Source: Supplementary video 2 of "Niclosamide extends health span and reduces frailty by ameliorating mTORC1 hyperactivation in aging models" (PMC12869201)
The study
The authors test compounds from an autophagy library, including niclosamide, for effects on ageing in the nematode Caenorhabditis elegans and in mice.

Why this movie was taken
It belongs to the worm compound screen and is the vehicle (no compound) control; a companion video shows niclosamide. The strain is TJ1060, which loses reproductive capacity above 25 °C. About 20 synchronized L1 larvae were placed per well of a 96-well plate containing NGM agar and concentrated OP50 E. coli, and kept at 25 °C. On day 10 of adulthood, M9 buffer was dispensed into the wells and swimming was recorded. Library compounds were tested at 50 µM. The view appears to be ordinary transmitted or reflected light without a fluorescent marker: one whole well, part of a neighbouring well at left, and what looks like the moulded plate letter "H" at right. Frame interval, playback speed, time since buffer addition and scale are not given.

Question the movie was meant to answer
How much, and in what manner, do vehicle-treated day-10 adult worms move in liquid?

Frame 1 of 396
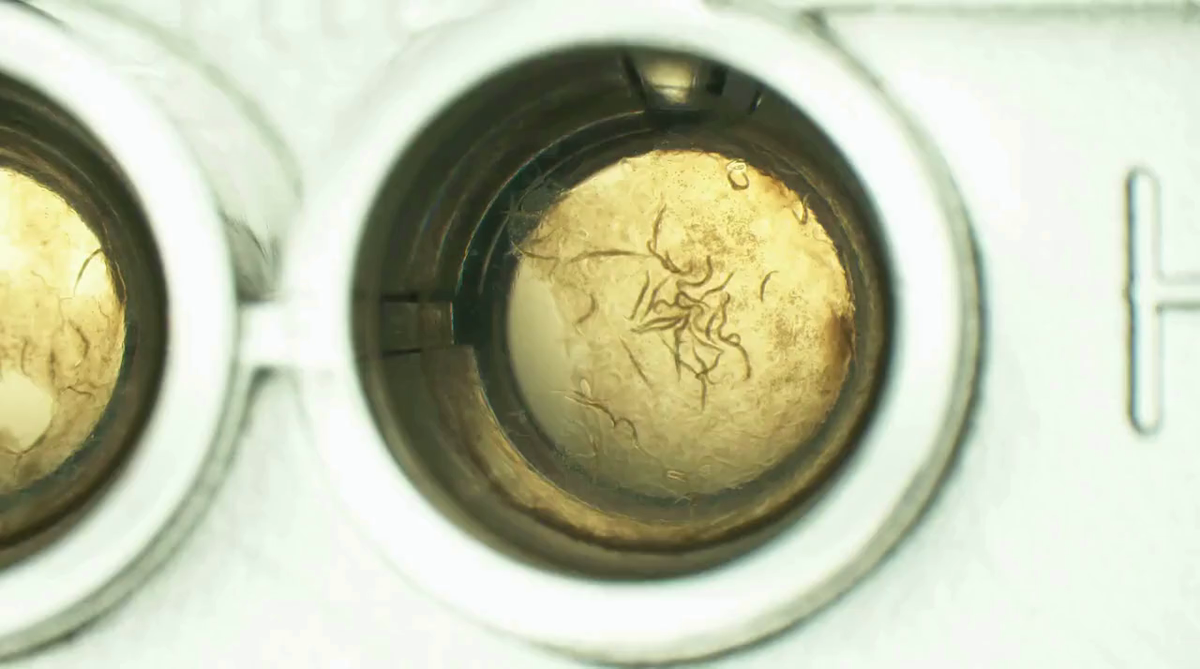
The system is a small population of old *C. elegans*, day-10 adults, whose nerves and muscles are about to be tested by swimming. Each worm bends using four longitudinal bands of body-wall muscle, 95 cells in all. Cholinergic motor neurons contract one side while GABAergic neurons relax the other, and the fluid-filled, cuticle-bound body springs against them. From other work, young adults placed in liquid switch from crawling in S-shaped waves to thrashing in C-shaped bends, at roughly two cycles per second. With age, motor-neuron output weakens and muscle loses sarcomere order and mitochondrial function, so thrashing slows or becomes intermittent. TJ1060 is sterile at 25 °C, so these should be the original animals rather than their progeny. Without compound, they set the baseline for ordinary decline.

Roughly twenty worms are visible, many overlapping in a loose tangle mid-well, with others scattered toward the edge. The buffer probably gathered them as it was added or settled, although attraction to food or to one another is possible. Some bodies hold C- or S-shaped bends, while others lie nearly straight. Both postures occur within a swimming stroke, but also in resting, paralysed or dead worms, so one frame cannot tell who is active. Successive changes in body curvature will.

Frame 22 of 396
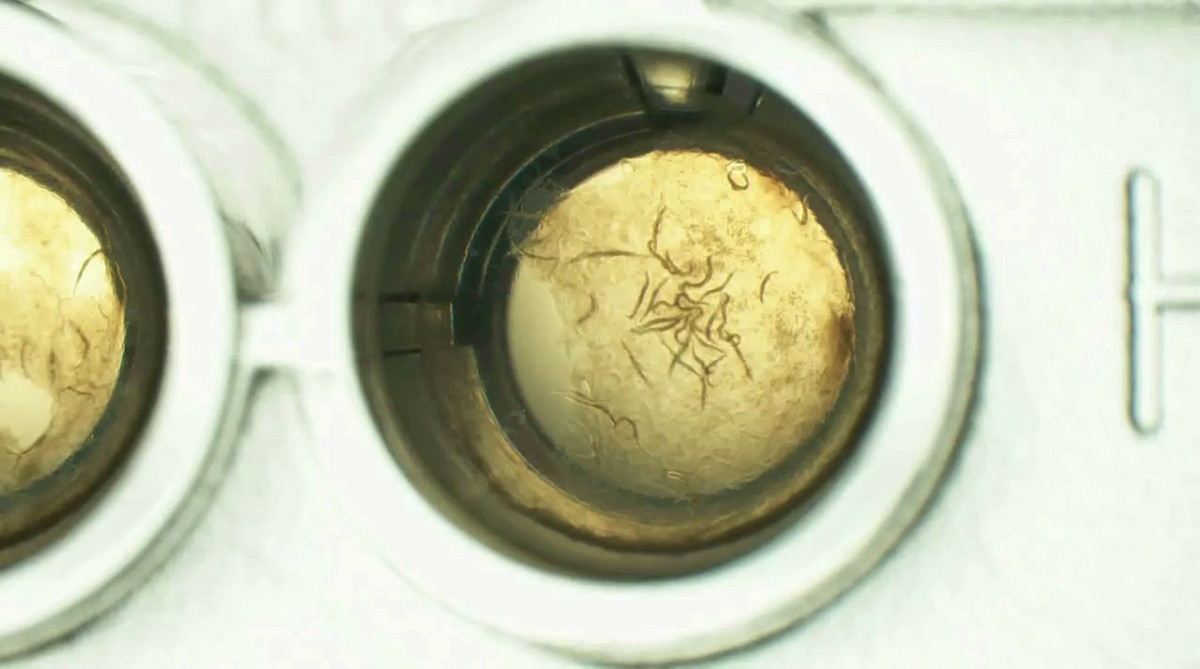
Some of these day-10 worms can still drive body bends, while others barely change shape, so motor ability appears uneven across the population. On the right of the tangle, one worm straightens its body while keeping the tight curl it already had at one end. Several bodies in the lower centre also change curvature and cross one another differently, and a tapered body end at the lower left of the tangle swings sideways. Flow would tend to carry neighbours together, so these local shape changes beside still worms point to muscle contraction, although an active worm may also push the bodies it touches.

The isolated straight worm, the parallel pair beside the tangle and the small curved worm on the opposite side nearly keep their shapes and places. They may be pausing, which swimming worms do more often with age, or be weak, paralysed or dead; this short interval cannot separate these. The worm near the lower edge keeps its end bend almost unchanged, shifting only by about half a body width, so it does not yet show motor output of its own. With no frame interval given, stroke rate cannot be calculated.

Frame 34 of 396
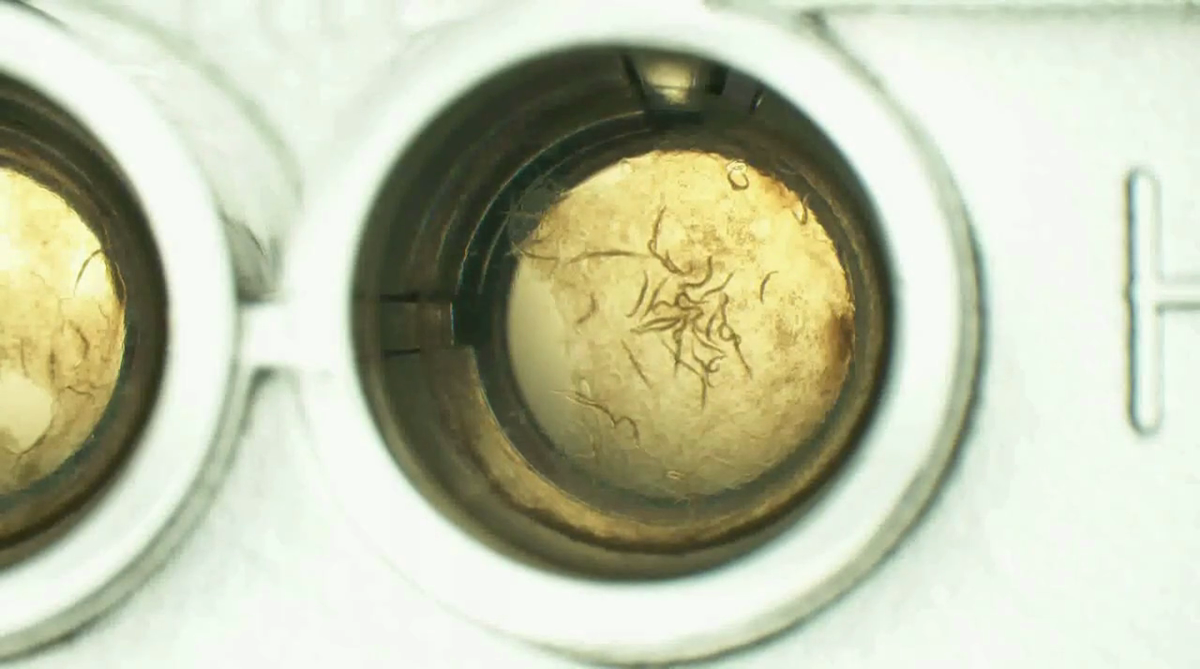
The active worms are still bending in place, and the bends are mostly confined to part of the body rather than sweeping through it as a full thrash. In the lower centre of the tangle, one worm draws an end into a tight hook. On the right, a curled end opens into a wider loop while the long, straight body beyond it barely moves. Strong local contraction without matching movement elsewhere could mean that old motor circuits or muscle no longer carry the bend along the body, or simply that a bend has only just begun; contact with neighbours or the agar could also hold part of a worm still.

The tapered end at the lower left of the tangle swings back again, so it is moving to and fro rather than drifting. The worm near the lower edge keeps its end bend, with no reversal that would show live motor control. The small curved worm opposite and the isolated straight worm do not move at all, and the parallel pair is nearly unchanged, which still fits pausing, weakness or death.

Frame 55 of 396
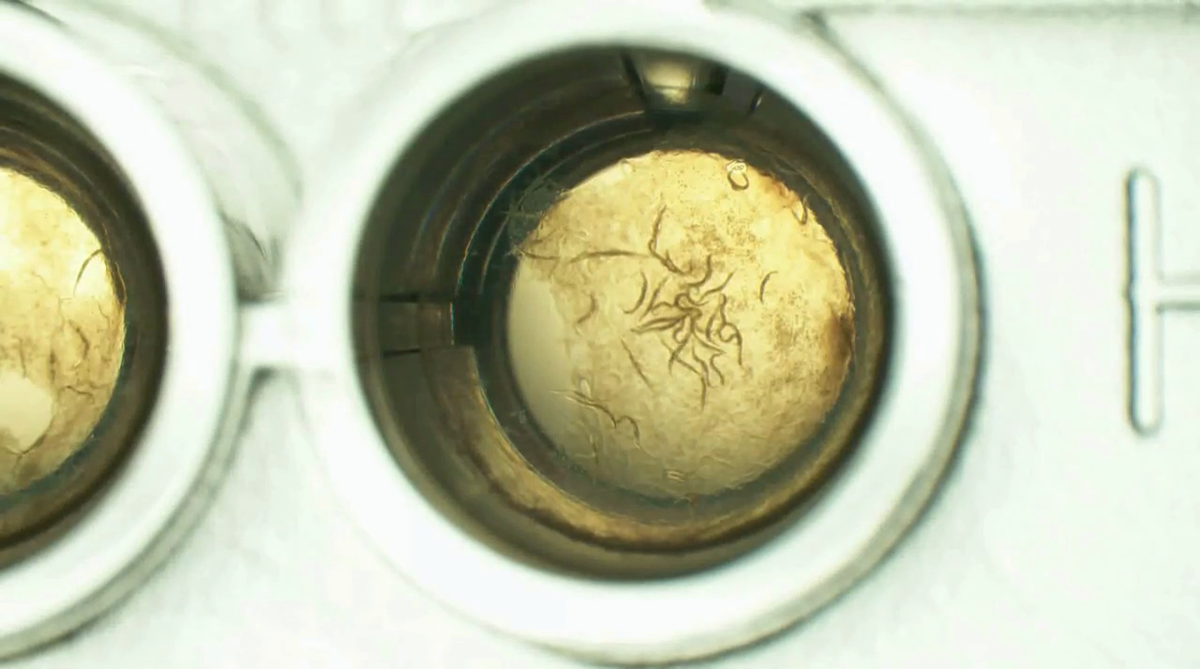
The active worms are now reversing and spreading their bends, so some old motor circuits still produce more than a fixed local contraction. In the lower centre, the bend that began as a hook at the free end shifts toward the other end, and the free end starts to curve the opposite way, leaving a shallow S late in the interval. This is what a travelling wave looks like: contraction passes along one side while muscle on the other side shortens behind it. It weakens my earlier suggestion that bends fail to travel along the body. On the right of the tangle, the long body beyond the loop, nearly still before, gradually curves inward, so its straight posture may have been one phase of a stroke, although overlap makes it hard to be sure that loop and body belong to one animal.

The outer worm of the parallel pair also bends at its lower end, so inactivity is less likely for it. The isolated straight worm still does not respond. Active worms flex largely in place, with little net travel.

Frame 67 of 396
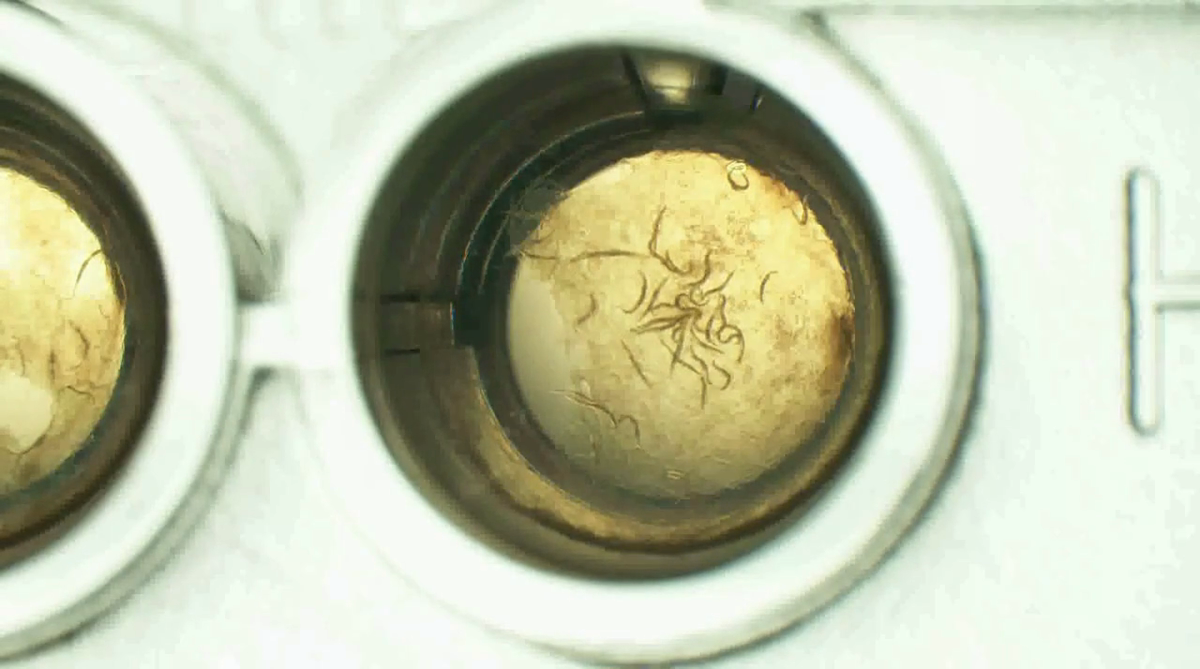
The lower-centre worm bends again after its shallow S, and this time the free end curves to the opposite side from its first hook. Its motor circuit can therefore alternate sides as a swimming stroke requires, rather than repeat one isolated contraction. Motor neurons are probably exciting muscle on the new side while inhibition relaxes the first; recoil alone could straighten the body but would not readily bend it the other way. The old bend at the far end relaxes as the new one enters. On the right of the tangle, the long body beyond the loop also curves further inward, continuing its bend. Neither worm gains much ground, so these bends produce little useful propulsion, perhaps because they are weak, poorly coordinated or obstructed by neighbours.

In the middle of the tangle, a slender body end curls into a loop, still faint. The isolated straight worm, the parallel pair, the small curved worm opposite and the worm near the lower edge show no clear change. The coarser image in this frame makes smaller twitches unreliable. For worms that moved earlier, stillness now fits intermittent activity better than death.

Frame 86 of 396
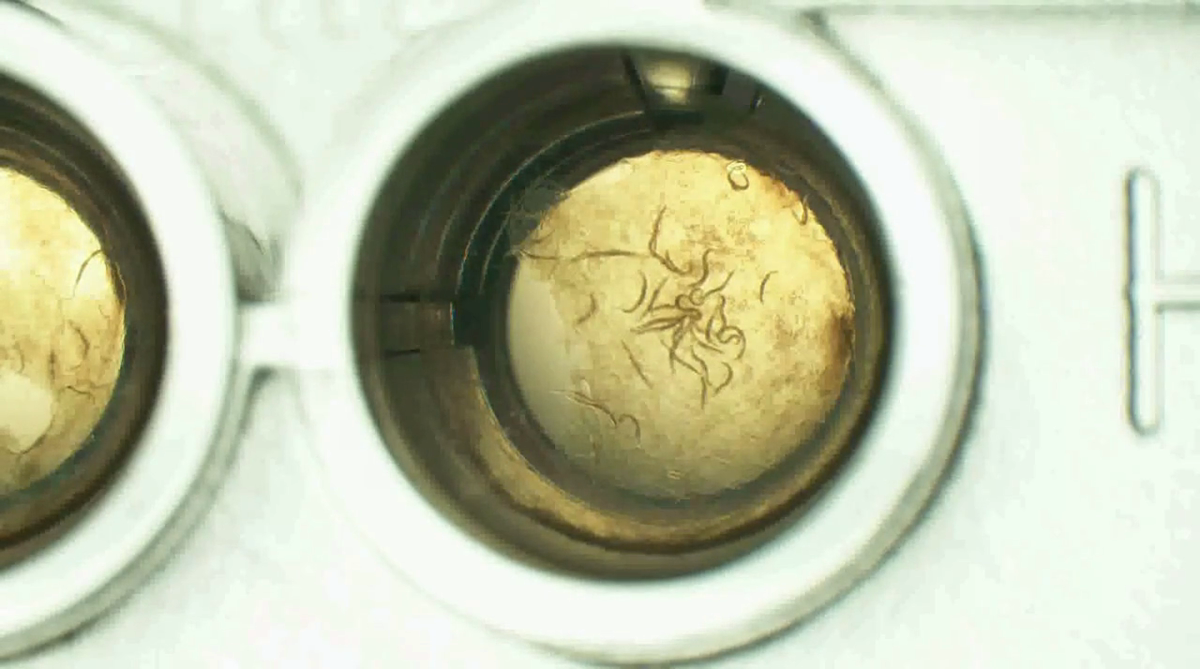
Another worm in the tangle is now driving a bend, so motor output is not limited to the two animals I have been following. At the upper edge of the tangle, a worm that was fairly gently curved bends its free end over and takes up a shallow S. An S needs opposite muscle bands to be shortened at different points along the body, so its motor circuit probably still alternates sides, although neighbours may hold its inner part. In the middle, the slender end that had begun to loop closes into a ring beside its right-hand neighbour, a much deeper bend than most in the well.

The lower-centre worm passes its bend along the body: the deepest point moves from about a third of the visible length from the free end to about four fifths. The motor circuit is therefore still handing contraction from segment to segment, yet the worm does not swim away. On the right, the long body beyond the loop keeps curling inward, through slow or prolonged muscle excitation or through contact with other worms.

The isolated straight worm, the parallel pair and the small curved worm opposite hold their shapes. Activity therefore remains uneven, with little travel.

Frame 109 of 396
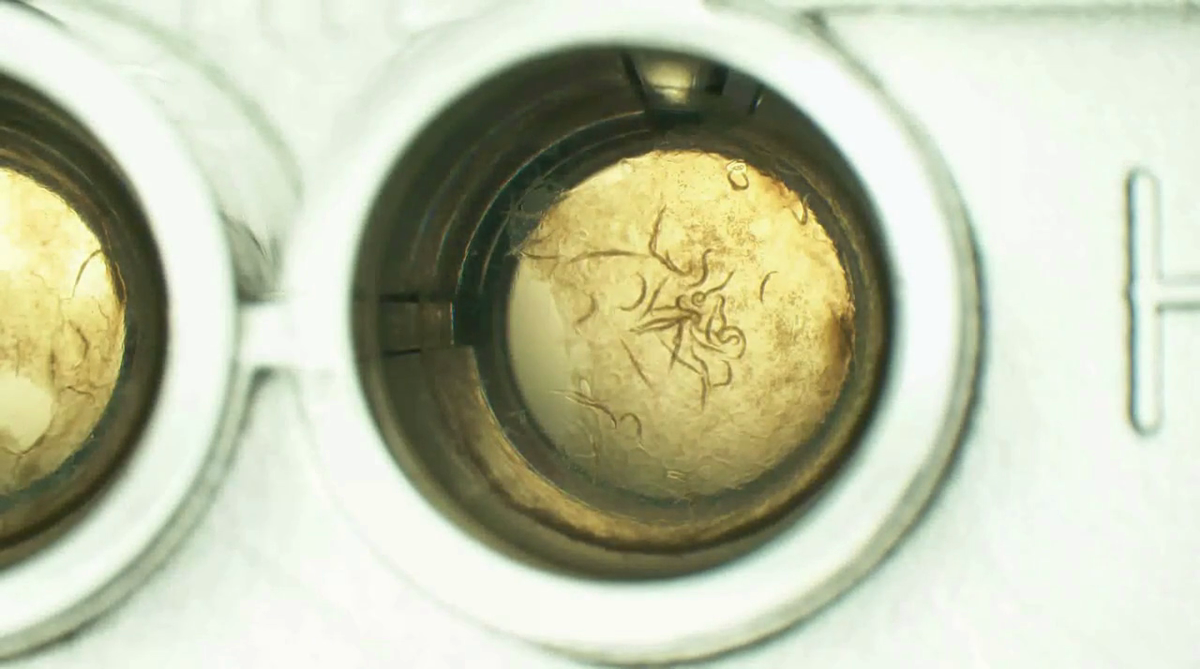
The slender worm in the middle of the tangle winds its looped end still tighter, into a small spiral much deeper than most other bends in the well. Sustained shortening of muscle along one side would do this, probably with weak or late activation of the opposing side, although overlapping neighbours could help hold the coil. Coiling of this kind is known from other work to become commoner as swimming worms age (PMC4102393). The lower-centre worm, after a near pause, starts a second bend at its free end on the same side as the last and carries it partway along, giving a squarer hook. It has skipped the opposite bend that a balanced stroke would include.

The outer worm of the parallel pair deepens its arc as its upper end hooks over, and the bent worm near the lower edge lifts its inner end away from its neighbour. Both are clear of the tangle, so being pushed by neighbours is less likely, and their earlier stillness looks more like pausing. The upper worm holds its S, and the long body on the right has nearly stopped curling. The isolated straight worm still shows no response. No worm visibly swims away.

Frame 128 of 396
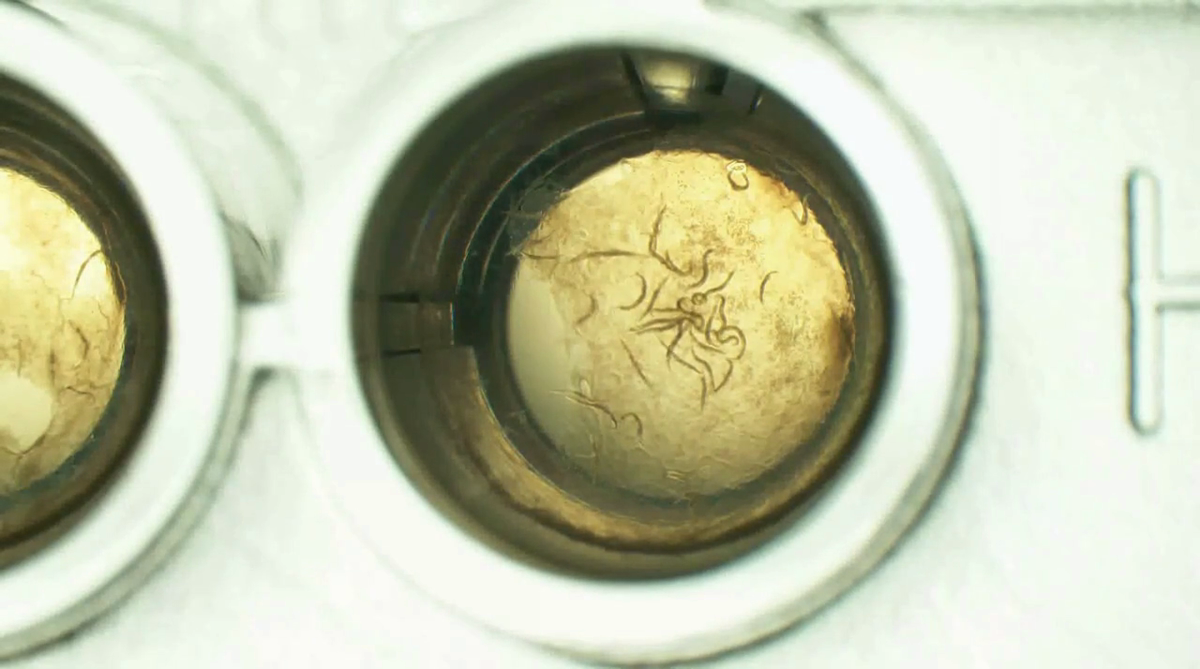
The lower-centre worm carries its bend to the far end and lets it fade there, so its squarer hook becomes a much straighter, gently curved line. The bend moves steadily from the middle of the body outward rather than springing open in place, which points to muscle activation passing along the body, with cuticle recoil straightening the part behind. An old motor circuit can thus keep sending bends down the body, about one every forty frames so far.

In the middle of the tangle, the coiled worm keeps its ring and tightens it slightly, which fits sustained one-sided shortening, although contact with neighbours may help hold it. At the lower left of the tangle, the tapered end swings across again and meets a still, straight body, so the two together look like one bent outline.

The upper worm holds its S, and the long body on the right stays curled. The parallel pair, the isolated straight worm and the worm near the lower edge change little, so movement remains concentrated in a few animals and produces almost no travel.

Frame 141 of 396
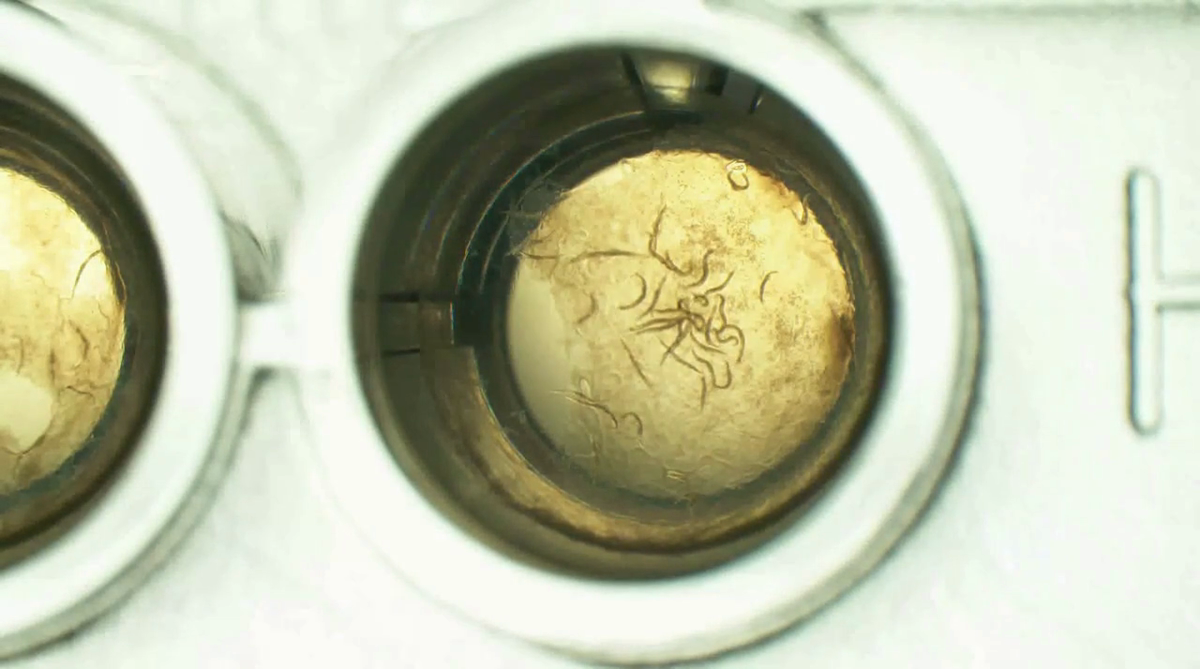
Several old worms are now releasing long-held bends while another begins a new stroke, so their motor circuits are not locked in contraction. On the right of the tangle, the long body that had stayed curled swings outward into a more open curve. In the middle, the coiled worm loosens its ring late in the interval, which weakens the idea that neighbours were pinning it. Excitation of the shortened side probably falls, with cuticle recoil and perhaps opposing muscle opening the bend.

The lower-centre worm does the reverse, starting a fresh bend at its free end and rounding it into a U. The bend is on the same side as the previous two, so its strokes are lopsided rather than alternating. Beside it, the tapered end at the lower left swings outward past the straight body, continuing its own rhythm.

The upper worm keeps its S. The outer worm of the parallel pair begins to straighten the tip of its lower end, while the isolated straight worm and the small curved worm opposite show no clear response. The bends still bring little travel.

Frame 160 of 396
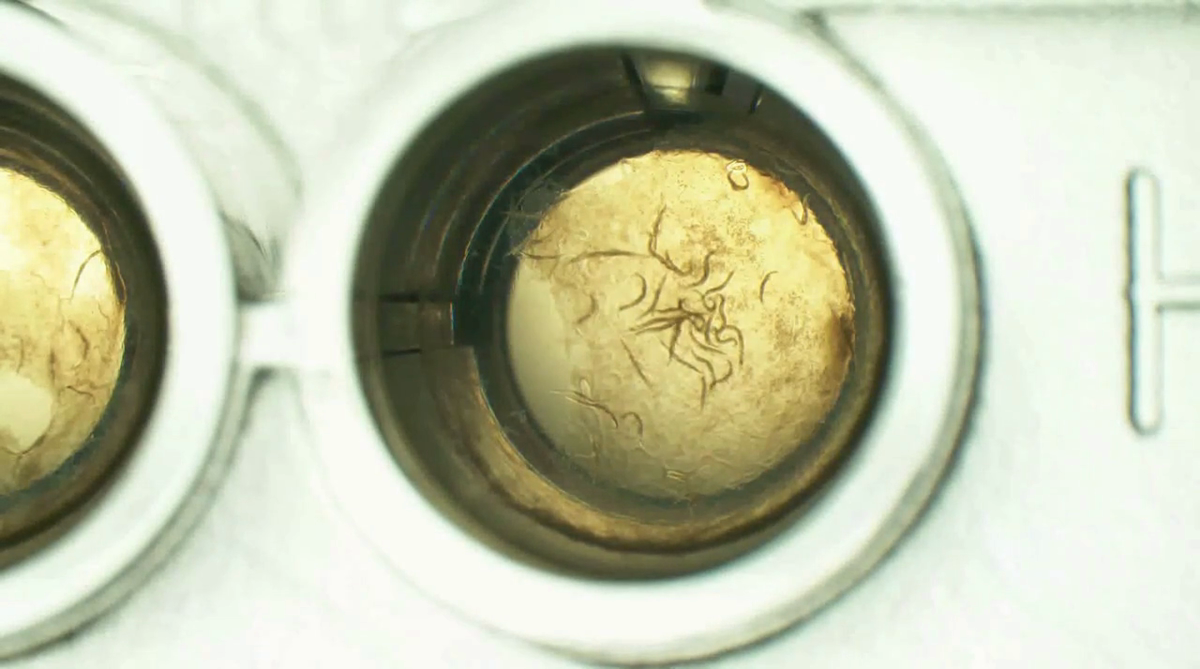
The coiled worm in the middle keeps releasing its bend. Its end shrinks to a small closed curl as it slips toward its right-hand neighbour, then, in the second half of the interval, opens into a hook. Having coiled, held and then opened over several intervals, it shows that its deep bend was reversible rather than a fixed contracture. Excitation of the shortened side has probably fallen, although where its body ends among the overlapping worms is uncertain.

The lower-centre worm turns its rounded U into a squarer, then shallower hook because the bend travels from near the free end toward the far end. Its free end begins to curve slightly the other way behind it. Muscle segments are being activated in sequence, as in an ordinary swimming wave. At the lower left of the tangle, the tapered end swings back, repeating its sideways stroke.

The right-hand body opens slightly further, the outer worm of the parallel pair straightens its lower end, and the upper worm's free end starts to swing outward. These small, gradual changes show that worms outside the busiest spot are still active. The isolated straight worm and the small curved worm opposite show no response.

